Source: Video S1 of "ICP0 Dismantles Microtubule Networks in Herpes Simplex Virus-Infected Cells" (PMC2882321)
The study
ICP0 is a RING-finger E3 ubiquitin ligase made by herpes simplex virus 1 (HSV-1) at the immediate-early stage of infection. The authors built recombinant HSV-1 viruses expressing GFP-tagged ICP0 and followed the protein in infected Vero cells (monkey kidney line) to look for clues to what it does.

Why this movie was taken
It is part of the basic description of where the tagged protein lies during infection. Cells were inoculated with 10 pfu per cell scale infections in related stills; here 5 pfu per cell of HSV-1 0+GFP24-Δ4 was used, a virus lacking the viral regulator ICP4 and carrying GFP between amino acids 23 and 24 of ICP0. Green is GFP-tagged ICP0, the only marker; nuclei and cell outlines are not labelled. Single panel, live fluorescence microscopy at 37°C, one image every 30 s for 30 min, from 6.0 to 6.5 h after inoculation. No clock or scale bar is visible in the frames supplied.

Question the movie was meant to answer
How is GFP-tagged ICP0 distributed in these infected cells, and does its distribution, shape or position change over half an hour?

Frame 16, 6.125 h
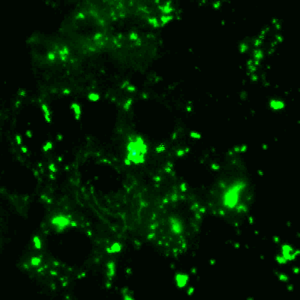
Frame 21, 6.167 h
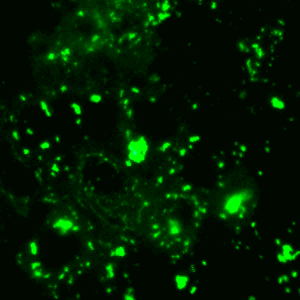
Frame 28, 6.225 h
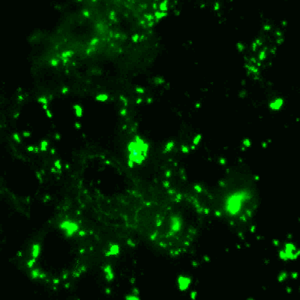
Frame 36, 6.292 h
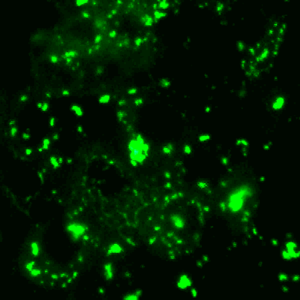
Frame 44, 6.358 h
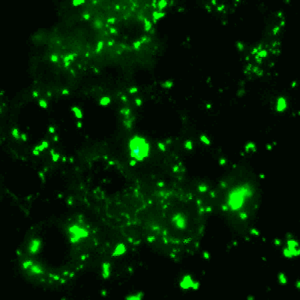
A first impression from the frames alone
ICP0-decorated long fibres kink and break into beads and short threads within minutes, which could mean ICP0 dismantles microtubules. Seen: two long curved ICP0 fibres run smoothly past the presumed nucleus up to about 6.15-6.2 h. They waver and kink near 6.21-6.225 h, and only short threads and beads remain by about 6.3 h, without recovery, while nearby puncta stay sharp. Inference: their length, curvature and late kinking fit microtubules or bundles that lose tension and are severed or depolymerised, possibly through ICP0's ligase activity. ICP0 leaving intact filaments, or membrane tubules fragmenting, would look the same. An ICP4-null virus makes few late proteins, which points to an immediate-early product. The background describes a basic localisation movie and does not predict loss of a filament system.

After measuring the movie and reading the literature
Herpes protein's fibres buckle, then break up
In one infected cell, two long fibres coated with the herpes protein ICP0 kink and fall into short pieces in about ten minutes, which fits the source paper's own main result that ICP0 dismantles microtubules, although this movie has no microtubule label.

This movie has no tubulin label, and no RING mutant or light control was filmed in the same virus. It can show that fibres change; it cannot show what they are or what breaks them.

What is seen is real but small: two of two long parallel fibres in one cell. They pass smoothly below the nucleus for ten minutes, waver from about 6.18 h, kink by 6.22-6.25 h and are mostly short threads and beads by about 6.29 h. Their path length over chord stays at 1.06-1.10 through frame 21 and reaches 1.29-1.30 in frames 32-38, the value for random paths in that cytoplasm. Several measurements did not help: skeleton length and path contrast were flat, and late values partly return because moving puncta fill the path. The loss therefore rests on inspection plus the tortuosity change. Not every line goes. A third strand in the cell stays until about 6.38 h, and a faint branched line at the left edge is still present at the end. Focus steps and jumps are absent, though a slow focus change is possible.

The interpretation is the paper's title. In Video S2, two of two cells with clear lines of RING-intact ICP0 lose them; in the larger cell long lines go from 99 px to zero by frame 13 and leave beads. In Video S3, without the RING finger, 48 of 52 tracked segments remain continuous after 30 minutes. In Video S4 nocodazole turns lines into beads in several cells, while thick bundles elsewhere persist. Fixed cells show tubulin with ICP0 in lines and beads, and intact networks without ICP0. These come from other viruses, after cycloheximide release or transfection.

Two points cut against a simple reading. Some RING-deleted fibres also loop and bend without breaking: mean bend rises from 2.74 to 3.16 degrees per pixel, and 5 of 52 segments become clearly more bent. Kinking is thus no sign of ligase activity. And in S2 the fibres bead in place, without the kinking seen here. A two-step break-up is possible but poorly supported.

The nearest known work is the source paper, which gives the same line-to-bead change over 10-20 minutes. It uses Video S1 only for moving globular bodies, and Fig. 3 shows lines for this virus. What is left is an unremarked example, in one cell, in an ICP4-null virus without drug. Searches found no closer test.

Verdict: observation confirmed for two fibres in one cell; interpretation likely (about 75%) but inferred, and already the source paper's main result.

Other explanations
(1) ICP0 leaves filaments that stay intact: about 7%. For: no tubulin marker. Against: the fibres change shape before they go; tubulin disperses with ICP0 in related infections.
(2) Fibres leave the focal plane: about 7%. For: single plane, faint fibres, slow rise of blob size 1.60 to 1.77 px. Against: no step; pieces and puncta nearby stay visible.
(3) Light damage or bleaching: about 4%. For: 61 exposures, no unexposed control. Against: RING-deleted fibres brighten at the same interval, but light dose is not shown to match.
(4) Tubular membranes breaking up: about 4%. Against: the paper reports no overlap with MitoTracker, LysoTracker, beta-COP or calreticulin, tested for ICP0 bodies, not these fibres.
(5) Cell contraction or motor forces bend fibres, ICP0 a bystander: about 3% for the whole event. It may well account for the kinking step, since buckling occurs without RING.

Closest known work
PMC2882321 (source, opened) is the nearest: same protein, cell line and line-to-bead change over 10-20 min. What is left: an unremarked example in the ICP4-null GFP24 virus without cycloheximide, and kinking before break-up (1 cell).
PMC12607867 (opened, passages only): cytoplasmic ICP0 structures overlap endosomal and autophagy markers; the passages returned do not treat microtubule loss.
PMC5850399 (opened, passages only): cytoskeleton review; passages on ICP0 concern capsid transport and import.
PMC2861674, PMC4092860: search hits, not opened.

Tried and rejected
Skeleton length in the fixed box (counts bead chains). Path contrast and gap fraction (do not separate fibres from random paths). Ridge continuity in S1 (returns when puncta fill the path). Sudden focus shift, drift or splice. 'Only beads by 6.3 h' (third strand persists). Loss of all line-like structures in the field (left-edge line persists). The ICP4-null argument for an immediate-early product: early proteins such as ICP6 leak in ICP4-null viruses, and the paper finds ICP0 stays nuclear when only immediate-early proteins are made.

